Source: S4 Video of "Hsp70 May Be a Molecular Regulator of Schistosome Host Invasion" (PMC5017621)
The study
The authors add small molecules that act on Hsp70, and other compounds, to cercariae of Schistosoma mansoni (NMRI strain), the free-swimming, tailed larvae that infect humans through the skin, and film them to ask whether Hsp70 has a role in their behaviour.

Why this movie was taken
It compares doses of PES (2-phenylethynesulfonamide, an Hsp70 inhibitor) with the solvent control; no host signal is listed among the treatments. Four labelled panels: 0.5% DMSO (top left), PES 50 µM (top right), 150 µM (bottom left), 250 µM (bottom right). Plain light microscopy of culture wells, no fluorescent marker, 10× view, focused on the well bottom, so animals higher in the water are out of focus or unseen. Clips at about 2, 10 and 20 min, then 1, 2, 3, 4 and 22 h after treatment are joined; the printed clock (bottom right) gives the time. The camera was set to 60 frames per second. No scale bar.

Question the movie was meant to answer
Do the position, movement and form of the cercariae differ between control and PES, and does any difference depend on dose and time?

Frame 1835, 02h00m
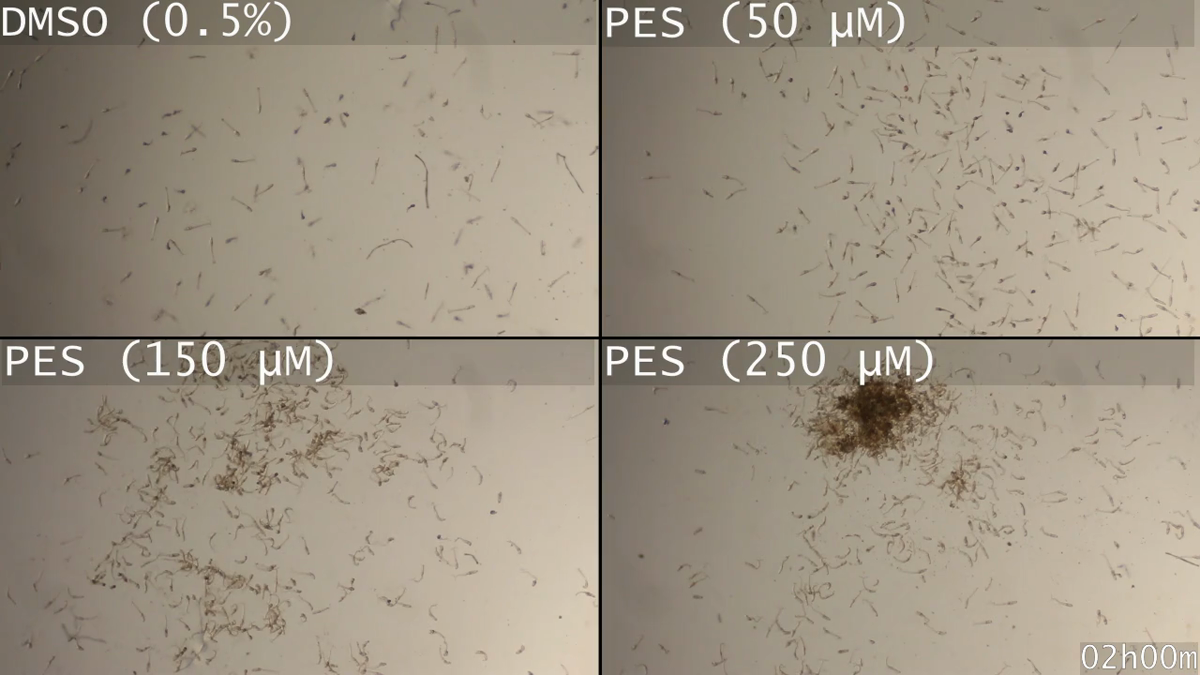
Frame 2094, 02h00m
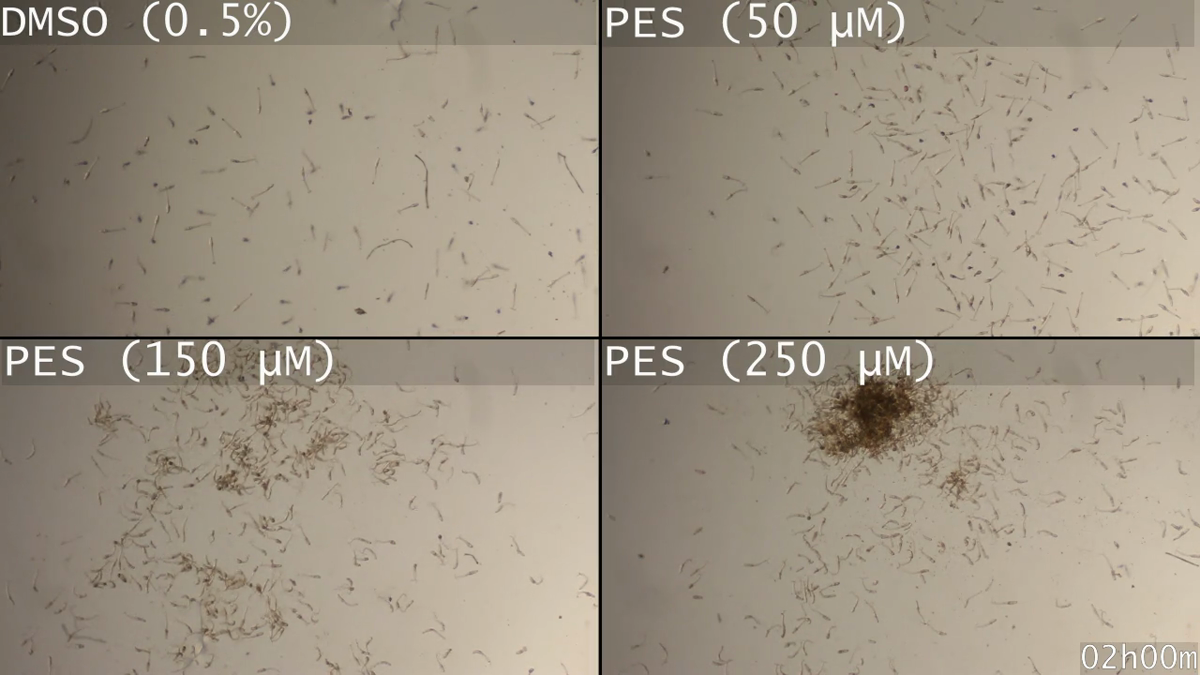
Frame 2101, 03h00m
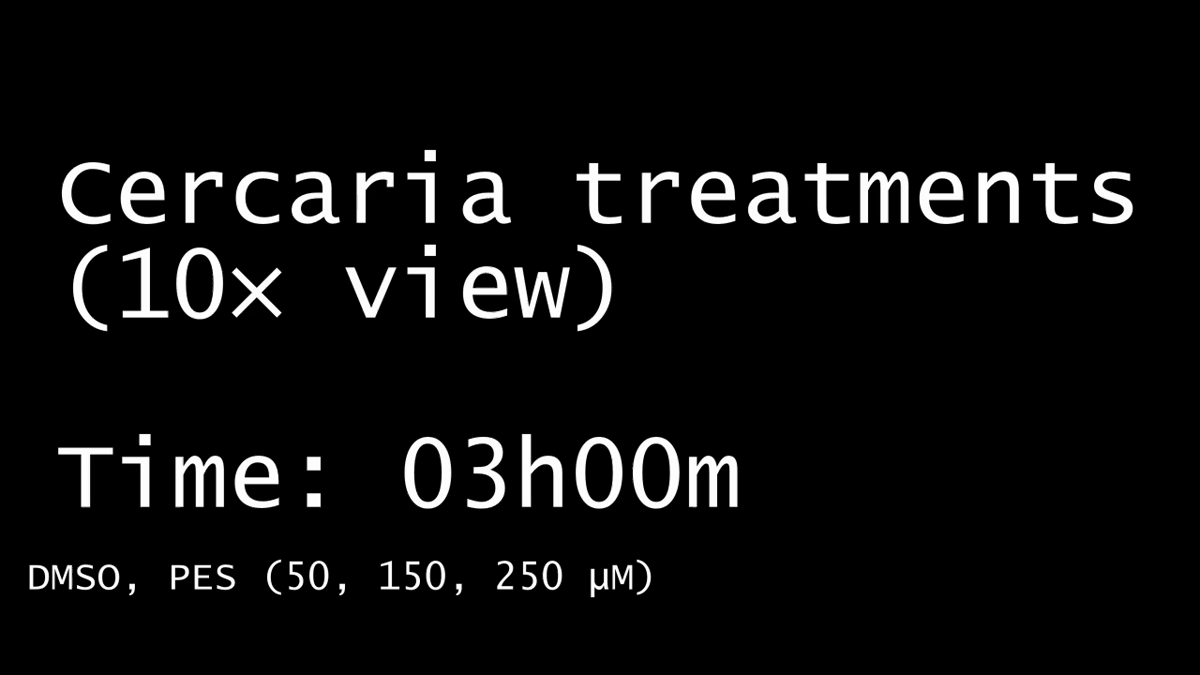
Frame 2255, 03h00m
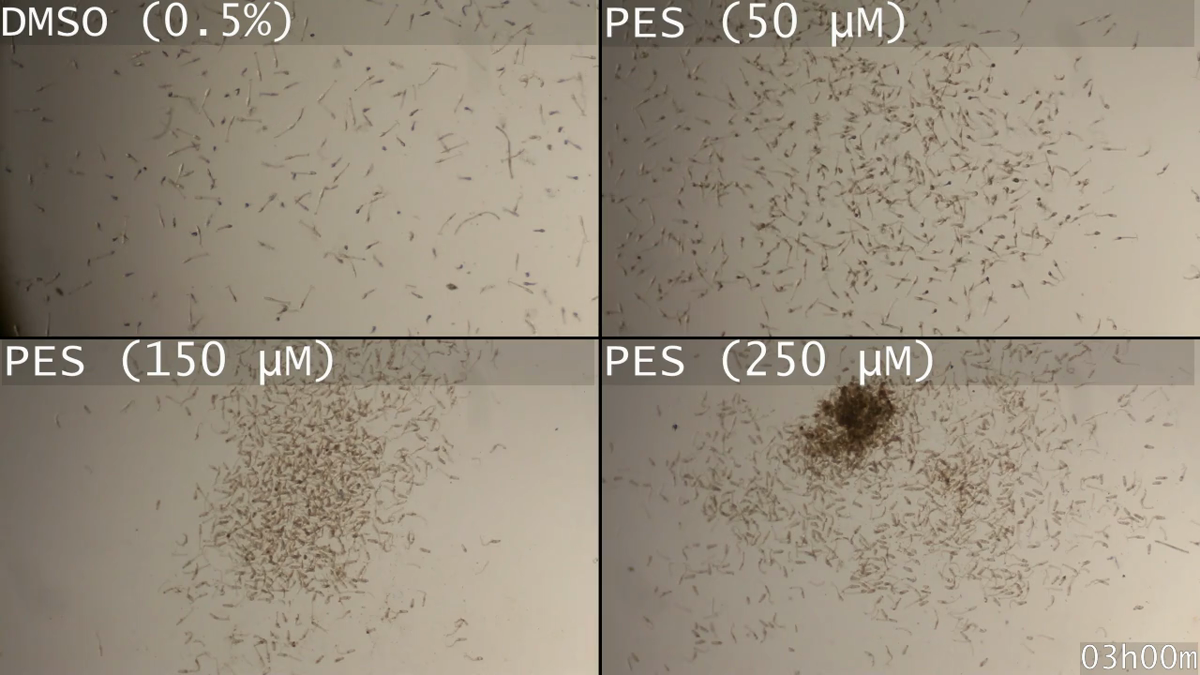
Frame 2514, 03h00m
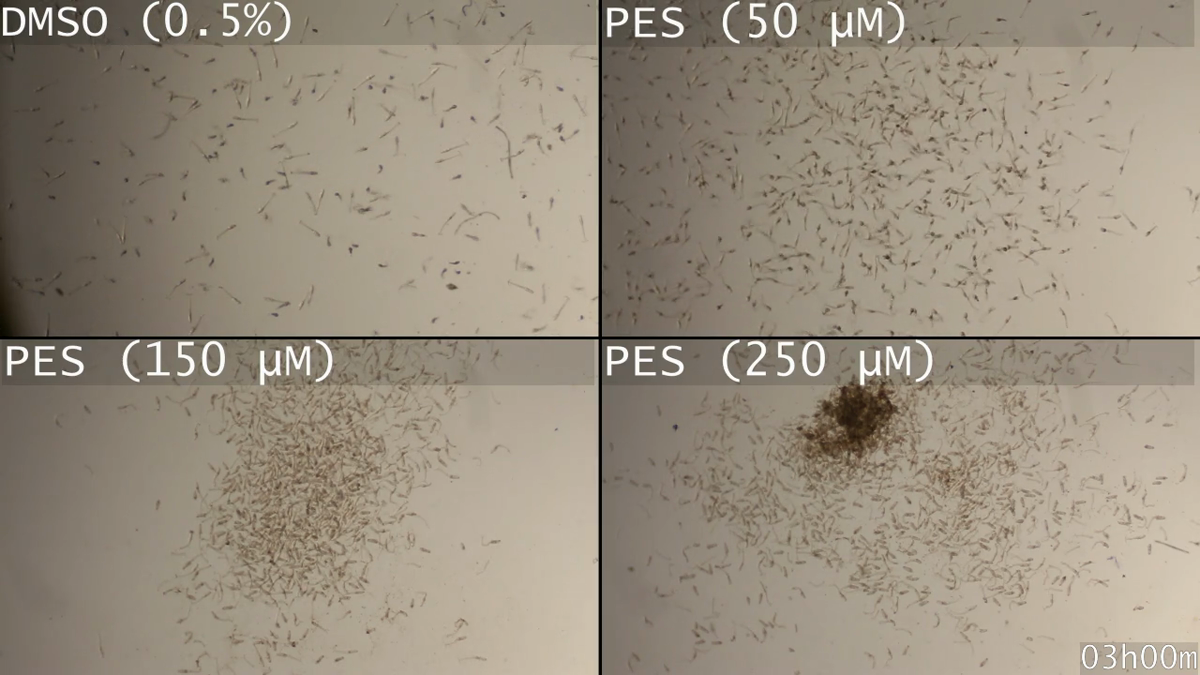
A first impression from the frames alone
Tails appear to be lost in the same hour in which movement collapses and the knots disappear. Seen: at 2 h most 150 µM larvae are long, curled and writhing in place, many in small knots and strands. At 3 h many are short bodies, most hold still, and the crowd is broad, with separate bodies and no knots. Inference: these may be one event. If tails or tail forks help hold the knots together, shedding would free the bodies. The opposite order, in which stiff or weakened larvae break at the body-tail junction when the well is swirled, would look the same. No host signal is listed, so partial transformation and damage both remain possible.

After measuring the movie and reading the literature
Tail loss, stillness and unclumping can come apart
In one drug-treated well of schistosome larvae, small knots vanished between the 2 h and 3 h clips while movement faded and some tails were dropped, but other wells show that these three changes need not happen together.

The first reader saw, at 150 µM PES, tails lost, movement collapsing and knots vanishing within one hour, and asked whether these are one event. No single larva can be followed across the gap, so that test cannot be run. What can be tested is whether the three changes always go together. They do not.

The knots at 150 µM are plain at 2 h and gone at 3 h. Movement falls steadily, with 0.43, 0.28, 0.13 and 0.06 of the dark mask changing in 0.1 s at 1, 2, 3 and 4 h; the still level is 0.02-0.03. It halves in the named hour but does not collapse only then. Tail loss does become frequent in that hour, but is partial: tailed/tailless counts in sparse areas were 14/0, 11/1, 8/5 and 10/7 at 1, 2, 3 and 4 h, scored by one observer with times hidden. The crowd core could not be scored.

In both 250 µM wells sampled hourly, knots persist at 4 h although movement has fallen to 0.02. So stillness did not undo those knots, which are larger than the 150 µM ones and may differ. In S9 at 2 h, larvae are mostly separate and tailless, and at least 4 of 5 bodies outside the crowd at the right edge changed shape against fixed debris. In S3 at 1 h, tailless bodies bend beside intact knots. So shedding does not require stillness. In the single 50 µM well no large knot appears in the clips examined, yet most larvae are tailless at 22 h.

Evidence for a link remains: in S9 knots have gone when tails have, and detached tails lie in knots. Bodies packed in knot centres with free forks outside argue against forks as main glue, but this was not counted. The dark area rose at 3 h in the other three wells, so handling may have helped spread weak knots; that is inferred.

The paper already reports clusters by 51 min, tail loss by 1-3 h and motile heads at 2 h. Fig 2J-L shows knots giving way to tailless bodies, and Figs 3C and 4B show that clumping at one dose and time varies. It does not measure movement or discuss dispersal. Overlapping processes under sparse sampling remain the best reading; transformation and damage cannot be separated here.

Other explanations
1. Shedding frees larvae from knots. For: S9 sequence, free tails trapped in or beside knots and tailless bodies next to them. Against: 8 of 13 scorable larvae at 3 h still tailed yet separate. 0.15 as main cause, 0.35 as a contribution. 2. Tail forks are the main glue. For: tail tips meet in small stars and some trapped tails have blunt ends outward. Against: many bodies are packed in knot centres with forks free outside (not counted). 0.15. 3. Stiff or dying larvae snap when the plate is moved. For: possible handling. Against: moving tailless bodies; praziquantel larvae in S10 are nearly still at 24 h (0.02) and, per the paper, mostly keep tails. 0.1 as main cause; may speed release. 4. Transformation versus toxic damage: cannot be told apart here; the paper reports death as well as tail loss.

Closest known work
PMC5017621 (opened, source) is nearest: same clusters, tail loss and timing; left as new are only the movement series, the small tail counts and the mismatch with knot survival. PMC9062357 (opened around keywords): cercariae lose the tail while using gland proteases and shedding glycocalyx in invasion; nothing on PES or knots. By abstract only, not opened: PMC3597483 (transformation with tail casting in as little as two hours), PMC5351870 (glycocalyx shedding in Trichobilharzia), PMC7948744 (PES binds Hsp70 cysteines). Six searches of openly licensed papers found none on dispersal of cercarial knots relative to tail loss; older tail-loss literature is poorly covered.

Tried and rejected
Automatic whole/body classification by length and width failed its DMSO control (0.55-0.79 'bodies' in tailed controls); hand scoring replaced it. Local darkness finds the 250 µM ball but not small 150 µM knots. Footage reuse checked: S8 and S10 PES match at 4 h and 24 h (r = 0.77 each; mismatched times 0.03-0.06; 10 min 0.44-0.50), so they were not counted twice. The change measure depends on density and magnification and mixes tails with bodies, so it is compared mainly within one panel series. Following larvae through the 2-3 h gap is impossible with these clips.

